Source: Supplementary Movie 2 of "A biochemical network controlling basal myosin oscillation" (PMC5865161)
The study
The authors use live imaging, genetics, optogenetics and modelling in the follicle cells (ovarian epithelium) of Drosophila egg chambers to ask how non-muscle myosin II (Myo-II) at the basal side of these cells is regulated over time. ROCK is a kinase that promotes phosphorylation of the myosin regulatory light chain.

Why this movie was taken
It is part of the basic description of a representative wild-type follicle cell, without drug or light treatment, in a dissected egg chamber cultured in medium and slightly compressed. ROCK-GFP reports ROCK; MyoII-mCherry reports the myosin regulatory light chain. According to the methods, ROCK-GFP for such recordings was carried in a ROCK mutant background to avoid excess ROCK. Confocal imaging, focal plane about 1 µm beneath the basal surface. Three panels: left, merge (ROCK green, Myo-II red); middle, ROCK alone in grey; right, Myo-II alone in grey. No membrane marker is included. One frame per minute, clock from 0' to 30' (minutes). Scale bar 5 µm.

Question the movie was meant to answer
Do the amount and distribution of ROCK and Myo-II at the basal side change over time, and how, if at all, are the two signals related?

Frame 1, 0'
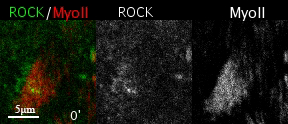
The follicle epithelium wraps the germline, and each follicle cell carries on its basal side, just above the basement membrane, a layer of parallel actin bundles loaded with Myo-II. From other work, these bundles run around the egg chamber's circumference. In stages 9 to 10 their myosin rises and falls over several minutes, largely out of step between neighbours, and this squeezes the tissue and helps it elongate. ROCK, recruited and activated by Rho1-GTP, favours phosphorylation of the regulatory light chain, both directly and by inhibiting myosin phosphatase, so motors assemble into filaments and pull on actin. Following both proteins in one untreated cell tests whether the kinase itself comes and goes at the basal side, and whether it does so before, with or after myosin.

At 0' one cell is already in a high-myosin state: Myo-II fills a broad, wedge-shaped basal area, while neighbouring cells show mostly sparse, roughly parallel streaks, presumably individual bundles. ROCK is much less enriched, with a few bright puncta within the myosin-rich area and a fainter patch along one flank, over a diffuse, probably cytosolic background. So abundant myosin here coexists with modest, only partly overlapping ROCK. One frame cannot tell whether myosin is building or declining, and without a membrane marker the cell's outline is inferred.

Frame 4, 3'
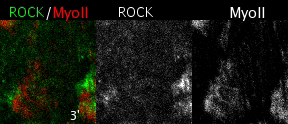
The central cell is unloading its basal myosin while a neighbour begins to load its own, so the two are out of step. In the central cell, Myo-II thins from a filled wedge to a patchy remnant, densest along the flank that also keeps a ROCK patch. This settles the opening question: myosin was at or just past a peak. The ROCK puncta inside the wedge brighten at 1' and are gone by 2', without a matching myosin rise. With little ROCK across most of the bundle area, phosphatase probably now outpaces phosphorylation, so filaments disassemble and leave the actin.

In the neighbour at the field's edge, ROCK is faintly raised at 2' and strong at 3', when Myo-II also becomes dense. The two territories overlap only partly, with the brightest ROCK beside the myosin rather than on it. ROCK may lead by about a minute, but one-minute sampling and a cropped cell make that tentative; movement into the focal plane could also contribute.

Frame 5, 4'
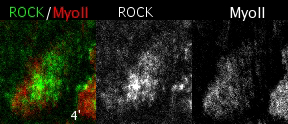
The central cell abruptly recruits ROCK to its basal side, which probably ends its myosin decline. Within one minute ROCK goes from near background to a broad domain through the middle of the cell, brightest in one central cluster. That is too fast for new synthesis, so ROCK is probably captured from the cytosol. Active Rho1 is the likely trigger, but in these cells its activity is concentrated at and near the basal junctions while ROCK gathers mid-cell (PMC5399299), so the ROCK domain should not be read as a map of active Rho1. Myo-II also begins to rise in this minute, though far less steeply: it fills in more evenly and extends faintly into the ROCK-rich area, but stays densest on the opposite flank. ROCK therefore appears largely beside existing myosin, as expected if phosphorylation and filament assembly take time.

The edge neighbour is in a later phase: its ROCK shrinks to a small patch while its Myo-II becomes denser and more uniform, so myosin outlasts the kinase peak. These opposite ROCK changes argue against a simple focus shift and strengthen the idea that ROCK leads, though the central cell's myosin must rise further to confirm it.

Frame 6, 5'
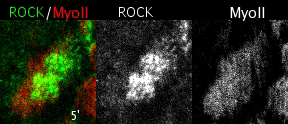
The central cell's myosin now follows its kinase, giving the rise the previous note was waiting for. ROCK keeps accumulating and condenses into two dense, adjoining domains in the middle of the cell. Myo-II spreads from the old flank into this ROCK-rich area, filling a broader and more even territory, with faint streaks beyond it that are probably individual bundles. ROCK therefore leads by roughly a minute, consistent with recruited kinase promoting light-chain phosphorylation and filament assembly on local actin. The match is still incomplete: the flank and one end hold Myo-II with little ROCK, perhaps motors left from the earlier pulse or phosphorylated elsewhere and then spread. Because these domains lie away from the junctions, their clustering may reflect ROCK favouring its own recruitment, or binding partners on the actomyosin; this movie cannot test either.

The edge neighbour has lost its ROCK patch, and its Myo-II is starting to thin, so loss of the kinase precedes unloading too. Farther along that edge, ROCK rises in a narrow strip beside modest Myo-II, apparently another local pulse.

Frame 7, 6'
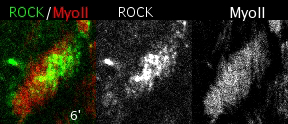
The central cell's kinase has begun to withdraw while its myosin is still building, so ROCK leads on the way down as well as up. ROCK largely clears from one of its two domains, leaving a narrower band joined to the other and fainter puncta toward one end of the cell. Myo-II nevertheless becomes denser and fills the basal area more evenly, including where ROCK has just left. Filaments already assembled probably outlive the kinase that promoted them, until phosphatase catches up. The ROCK domain may be dissolving at one side or shifting along the cell; one interval cannot separate these.

The neighbours fit this order. The edge cell, without ROCK since 5', has lost much of its Myo-II, while the narrow strip farther along loses ROCK as its Myo-II brightens. On the opposite side, a compact ROCK spot appears outside the myosin-rich area with almost no Myo-II; it could be a new local recruitment or simply an aggregate or vesicle.

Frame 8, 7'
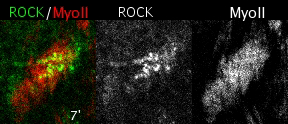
The central cell is now near its myosin peak while its kinase disperses. The broad ROCK domain breaks up within a minute into small clusters, some ring-like, joined in short, irregular rows, with little signal between them. Myo-II stays dense and becomes stronger toward the end of the cell where ROCK was concentrated at 6', while the opposite end, which had little ROCK, loses about a third of its signal. Myosin thus seems to be shifting toward the recently kinase-rich area, which supports local control by ROCK with a delay. ROCK is probably returning to the cytosol and persisting at only a few sites, though what ends its binding is not visible here; a focus shift should have dimmed Myo-II as well.

The ROCK spot outside the myosin-rich area has faded to a faint streak without any clear Myo-II rise there. That makes a stable aggregate in the plane less likely, but a vesicle moving away remains possible. The edge neighbour keeps some Myo-II with almost no ROCK, so its unloading is slower than kinase loss.

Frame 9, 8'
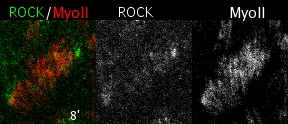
The central cell has passed its myosin peak and begun to unload, about two minutes after its kinase started to withdraw. The ROCK clusters that persisted at 7' are almost all gone, so they were short-lived recruitment sites, and without them phosphatase probably gains the upper hand. Myo-II still covers most of the same territory but is dimmer and patchier, with separate streaks showing and a thinner zone between the main body and one end. The kinase has collapsed much further than the myosin, as expected if assembled filaments disassemble gradually.

Unloading is not uniform. At that end, a small ROCK patch lies beside a rim where Myo-II has become denser, perhaps a local renewal. A compact ROCK spot also remains at the opposite margin, just outside the dense myosin; without a membrane marker, it could belong to this cell or its neighbour.

Among the neighbours, one set of bundles gains Myo-II with little ROCK nearby. Its kinase pulse may have fallen between frames or out of plane, so not every rise shows a visible ROCK lead.

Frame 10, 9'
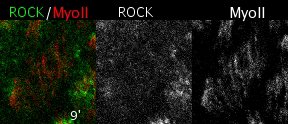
The central cell goes on unloading its basal myosin at about the pace of the previous minute, and by 9' less than a third of the peak signal is left. The dense Myo-II field breaks into separate, roughly parallel streaks, probably the motors remaining on individual actin bundles, while ROCK is near background through the middle. With the kinase gone, dephosphorylation probably outpaces phosphorylation and filaments come apart, emptying the cell within about two minutes of its peak. At the end that had a ROCK patch, the rim does not strengthen and ROCK fades, so this looks more like delayed loss than renewal.

The edge neighbour that pulsed at 3' appears to fire again: in the same territory, where there was almost none at 8', it recruits a broad, clustered ROCK domain, so pulsing recurs there after about six minutes. Its Myo-II rises in the same interval, partly within that domain, so any lead is shorter than the sampling can resolve. A second neighbour also gains ROCK, with a smaller Myo-II increase. These gains argue against a field-wide focus drop and show the cells pulsing out of step.

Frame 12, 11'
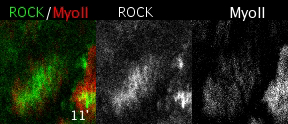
The central cell starts a second kinase pulse, about seven minutes after the recruitment at 4', so its basal contractility looks recurrent, though two pulses do not establish a period. At 10' the cell is near its low point, with sparse Myo-II streaks and background ROCK. By 11' ROCK forms a broad oblique band through the middle and into one end, again too fast for synthesis and so probably captured from the cytosol. Myo-II gains only a faint, more diffuse signal, densest beside the band at that end, so ROCK again rises ahead of most myosin.

The edge neighbour is further along, and now shows the lead I could not resolve at 9'. Its ROCK peaks at 10', where Myo-II forms a dense field with a gap close to the strongest ROCK. By 11' ROCK shrinks to two compact patches while Myo-II fills that gap, probably through delayed filament assembly. The streaks look softer at 11', but these opposite ROCK changes exclude focus as the whole explanation.

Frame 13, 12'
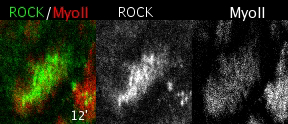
The central cell's second myosin rise now follows its kinase, repeating the order seen at 4' to 5' with a lag of about a minute. ROCK continues to accumulate, and its diffuse band sharpens into a dense oblique domain with short strands and clusters. Myo-II goes from faint streaks to a broad, fairly even field. Its gain is largest where ROCK stood a minute earlier, so the kinase probably biases where myosin loads as well as when. The field nevertheless extends well beyond the ROCK band on both flanks: dimmer ROCK there may suffice, or phosphorylated motors may spread before assembling on nearby bundles.

The edge neighbour is leaving its pulse: its main ROCK patch breaks into small puncta while Myo-II there stays dense. In its narrow arm, ROCK disappears and Myo-II thins within the same minute, so the myosin delay varies even within what appears to be one cell. A compact ROCK spot appears at its margin, of uncertain ownership. Another neighbour gains Myo-II with little visible ROCK.

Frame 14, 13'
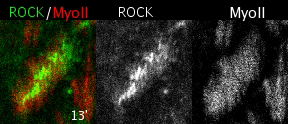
The central cell keeps loading myosin while its kinase starts to draw in, the stage it passed through at 6' in the first pulse. ROCK narrows from a broad oblique domain into a row of dense clusters along the same axis, with a weaker extension toward one end. ROCK may be leaving the flanks first, or contracting actomyosin may be sweeping it together. Myo-II becomes denser over the whole basal field, including flanks with little ROCK, and extends farther toward the end that ROCK has reached. Earlier phosphorylation probably still feeds filament assembly on bundles away from the clusters.

The edge neighbour has lost its ROCK puncta, and its dense Myo-II now thins into separate streaks, about three minutes after its kinase peak. Because the central cell gains Myo-II meanwhile, focus cannot explain this. The compact ROCK spot at the margin persists without Myo-II, so it may be a vesicle or aggregate. At the far corner, another ROCK strip appears beside only faint Myo-II, possibly a new pulse.

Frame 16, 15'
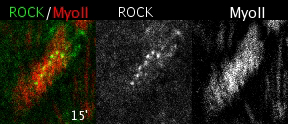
The central cell passes its second myosin peak, at 14' to 15', as its kinase collapses, repeating the sequence of 6' to 7'. ROCK first withdraws from one end of its band at 14', and by 15' the rest is reduced to a row of separate puncta, probably the last sites that still hold the kinase at the cortex. The row runs obliquely across the bundles, so each punctum might sit on a different one, but without an actin marker that is a guess. Myo-II meanwhile stays densest through the middle and gains toward the end that kept ROCK, while the end that lost ROCK first dims and separates into streaks by 15'. Unloading thus follows local kinase loss by about a minute there, and bundles drawing together may add to the central density.

At the far corner, the possible pulse is now confirmed: ROCK contracts to a compact patch at 14' as Myo-II rises, then largely disappears while Myo-II stays. The edge neighbour unloads to thin streaks, and the compact ROCK spot there vanishes by 14', so a stable aggregate in this plane is unlikely.

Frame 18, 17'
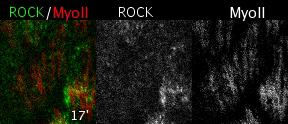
The central cell is completing its second contractile cycle: by 17' its Myo-II is down to less than a third of the peak, the level it had at 9', so the second pulse unloads about eight minutes after the first, which strengthens the case for a recurrent rhythm. The last ROCK puncta fade at 16' and are at background by 17'. Myo-II dims and splits into streaks at 16', then falls to thin, parallel remnants, presumably on individual bundles. Phosphatase probably now dominates, and motors leave the actin while bundles that can be reloaded remain.

The edge neighbour reloads. Its ROCK is faint and diffuse at 16', with only slightly thicker Myo-II streaks; by 17' ROCK is concentrated along the cell's probable edge and in an arc of clusters, and Myo-II is dense. The strongest ROCK again lies beside the myosin, not on it. Its previous pulse stood at this stage at 9', so its interval is also about eight minutes. These opposite changes rule out focus as the whole cause and suggest that each cell times its own ROCK recruitment.

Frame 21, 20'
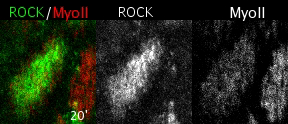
The central cell starts a third kinase pulse, about eight minutes after the second, so the rhythm persists. Myo-II thins further at 18' and is still sparse at 19', so it reaches its low only at 18' to 19', eight to nine minutes after the low at 10'. ROCK is at background at 18', spreads faintly through the cell at 19' while Myo-II has not yet changed, then fills most of the basal area by 20', its broadest and strongest recruitment so far. That speed again suggests capture from the cytosol. Myo-II has only begun to respond, as an even, grainy haze rather than clear streaks, perhaps motors not yet assembled along bundles. This is the clearest case yet of ROCK rising first.

The edge neighbour shows the same order in space: ROCK strengthens along its edge toward one end at 18', and Myo-II extends there by 19'. ROCK shrinks to a compact spot, then nearly disappears by 20', while Myo-II remains dense. ROCK recruitment probably travelled along this cell or fired at successive sites.

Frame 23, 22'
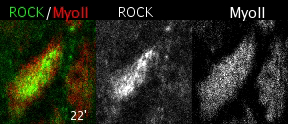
The central cell loads myosin for a third time, one to two minutes behind its kinase, so the same order now holds in three pulses. ROCK is still strong at 21', but by 22' it has drawn in from the flanks and one end to a narrow oblique band with a dense cluster, as in the earlier pulses. Myo-II climbs at both steps into a dense, even field reaching flanks and tips with little ROCK. This pulse began with ROCK across most of the basal area, so phosphorylation there may have started before the kinase withdrew.

The edge neighbour loses much of its Myo-II by 21', after its ROCK had gone. At 22' it carries a faint ROCK haze, and its Myo-II reaches slightly farther toward the central cell, whose facing edge has drawn back. The central cell may be contracting and stretching its neighbour, or the neighbour may be starting to reload; without a membrane marker this stays open.

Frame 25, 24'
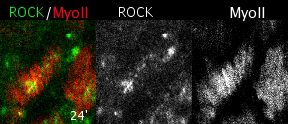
The central cell passes its third myosin peak as its kinase collapses, eight to nine minutes after the peak at 14' to 15', itself about eight after that near 7'. By 23' ROCK has tightened into one dense cluster plus a beaded row while Myo-II is dense and even; by 24' only a small meshlike cluster and faint beads remain. Myo-II then thins at the ends and separates into streaks, but stays densest in the middle, close to the remaining ROCK. Kinase lingering there probably sustains phosphorylation, although bundles drawing together could also concentrate motors.

The edge neighbour was indeed reloading, which settles the question left open at 22'. Its haze becomes a ROCK patch on the far side at 23', then shrinks as Myo-II turns dense throughout by 24'; stretching alone would not add myosin. A new ROCK cluster beside its end might recruit more myosin there, but the cluster's ownership is uncertain. Again, opposite myosin changes exclude focus as the whole cause.

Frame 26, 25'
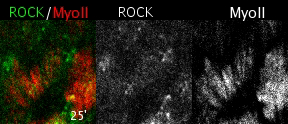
The central cell is now unloading its third pulse bundle by bundle, as its last kinase cluster fades. The meshlike ROCK cluster dims to a faint trace and the beads are gone. Myo-II breaks from a dense field into separate streaks, thinnest at the end facing the neighbour and strongest in the middle, where ROCK lasted longest. Phosphatase probably wins first where the kinase left first, but a few central bundles may simply have started with more motors.

The edge neighbour still gains Myo-II, mostly in the half away from the ROCK cluster beside its end. That cluster weakens without a matching local gain, so the extra recruitment I suggested at 24' gets little support. A small ROCK spot appears at its corner where Myo-II is dense, while ROCK strengthens in another cell at the field's edge that already carries moderate Myo-II. Another ROCK patch broadens beyond the central cell's far end, next to only sparse myosin streaks, perhaps an early pulse of uncertain ownership.

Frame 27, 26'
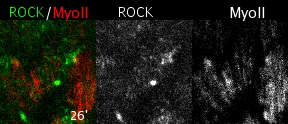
The central cell is close to its third myosin low, while the neighbour across the margin begins unloading. In the central cell, ROCK is near background over most bundles and Myo-II falls to thin parallel streaks, with only a few denser remnants in the middle. The neighbour has lost its corner ROCK spot, and its dense Myo-II splits into streaks, thinning most in the half toward the ROCK cluster beside its end. Myo-II drops in the edge cell too, so a small focus shift may add to the loss, though ROCK gains elsewhere argue against it as the whole cause.

That ROCK cluster strengthens again and extends along the margin, touching only a small Myo-II patch at the neighbour's corner, perhaps the start of a new pulse. The patch beyond the central cell's far end fades with only a local Myo-II gain at the adjoining tip, so a full pulse there looks less likely. Two very compact ROCK spots appear abruptly with almost no Myo-II; they may be vesicles or aggregates.

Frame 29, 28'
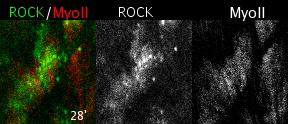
The central cell fires a fourth kinase pulse straight from its myosin low, about eight minutes after the third, so a rhythm of roughly eight minutes holds. At 27' ROCK forms clusters in the half facing the neighbour, with a weaker patch beyond; by 28' it is a dense oblique band reaching toward the far end, so recruitment appears to start in one half and spread. Myo-II follows that order, first as a grainy haze in the half with most ROCK, then as a broad field over most of the cell. At 27' that local gain is nearly offset by continued loss at the far end, so myosin over the whole cell barely changes while ROCK already climbs: the lead is still about a minute for the cell, though shorter locally. Some far-end signal may belong to an adjoining cell.

The edge neighbour keeps unloading to separate streaks, and its corner Myo-II patch fades with the ROCK cluster beside it, so the new pulse I suggested at 26' did not develop. Beyond its tip, another cell gains both proteins. One compact ROCK spot vanishes and another shrinks without a focused Myo-II response, favouring vesicles.

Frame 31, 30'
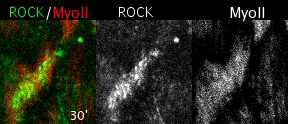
The central cell carries its fourth pulse along its length: myosin loads to a dense, even field while the kinase draws in. ROCK, strongest at 28' in the half facing the neighbour, fills the far half by 29', and by 30' narrows to an oblique row of clusters with its densest part there. Myo-II becomes dense in that half too, one step behind, so recruitment does progress along the cell. At the far end ROCK forms short strands roughly parallel to the bundles, perhaps docking along them. A ROCK arm on one flank vanishes without a Myo-II rise, so brief recruitment does not always load myosin.

The cell beyond the neighbour's tip loses ROCK while its Myo-II still climbs, and the edge neighbour itself nears its low, with only a faint ROCK haze at 30'. One compact ROCK spot nearly disappears, then returns brighter and displaced, fitting a moving vesicle.

Four pulses about eight minutes apart, with ROCK usually leading myosin, suggest that recurrent kinase recruitment paces basal myosin; this correlation alone cannot prove causation. The movie ends before this pulse unloads.

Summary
Follicle cells tension the egg chamber surface by loading Myo-II onto parallel basal actin bundles. Known from other work, Rho1 acts through ROCK to promote light-chain phosphorylation and filament assembly, while phosphatase reverses it; active Rho1 is concentrated near the basal junctions, whereas ROCK and Myo-II oscillate mid-cell (PMC5399299). Here the central cell begins myosin-rich with modest ROCK (0') and unloads by 3'. It then fires four kinase pulses, beginning near 4', 11', 19–20' and 27', so about every seven to nine minutes. Each rises within a minute or two, too fast for new synthesis, so ROCK is probably captured from the cytosol. Myo-II follows, filling a broader field, and peaks near 6–7', 14–15' and 23' as ROCK contracts into clusters and disperses. Myo-II then falls to sparse streaks, probably motors left on individual bundles, near 10', 18–19' and 26'. The fourth pulse is still loaded at 30'. Neighbours pulse on their own schedules, which argues against focus as the general cause; the best-seen one recruits ROCK near 3', 10', 18' and 23'.

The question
The movie answers it clearly for timing in this cell, partly for space, and not for cause. Both proteins change strongly in amount and distribution. In all four pulses ROCK reaches half its rise about a minute before Myo-II. Myo-II often starts to climb, more gently, within the same one-minute interval (4', 11'); ROCK clearly rises alone only at 19', and at 27' the myosin gain is confined to the ROCK-rich half. ROCK also falls first, by about one and a half to two minutes (6–8', 14–17', 23–25'). Overlap is partial: Myo-II tends to gain most where ROCK stands during loading (11–12', 27–30'), yet also covers flanks with little ROCK (13', 22', 30'), and some neighbour myosin gains show no visible ROCK lead (8', 12'). One-minute sampling limits the measured lag. One cell, without perturbation or membrane marker, cannot show that ROCK drives the rhythm.

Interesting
First, ROCK repeatedly narrows into an oblique row of clusters while Myo-II remains broad (13', 22', 30'). Contracting actomyosin may sweep ROCK together, or ROCK may detach from the flanks first and persist where it favours its own recruitment. The narrowing is clear, the mechanism is a guess. Imaging ROCK with actin every few seconds, with motor activity or ROCK kinase activity blocked, could separate these.

Second, ROCK withdraws while Myo-II is still rising or near its peak (6–7', 13–15', 22–24'). Delayed negative feedback, perhaps through contraction, myosin phosphatase or a Rho1 GAP, could end each pulse. The order is fairly secure, feedback is speculative. Blocking motor activity, or removing phosphatase or candidate GAPs, should prolong ROCK pulses if it exists.

Third, recruitment can travel: ROCK shifts along the neighbour at 17–20' and from one half of the central cell to the other at 27–30'. ROCK may spread as a wave, for instance from the junctions inward, or bind at successive sites. Confidence is moderate, because cell borders are inferred. Faster imaging with a membrane marker, a Rho1 sensor and local Rho1 photoactivation would test this.

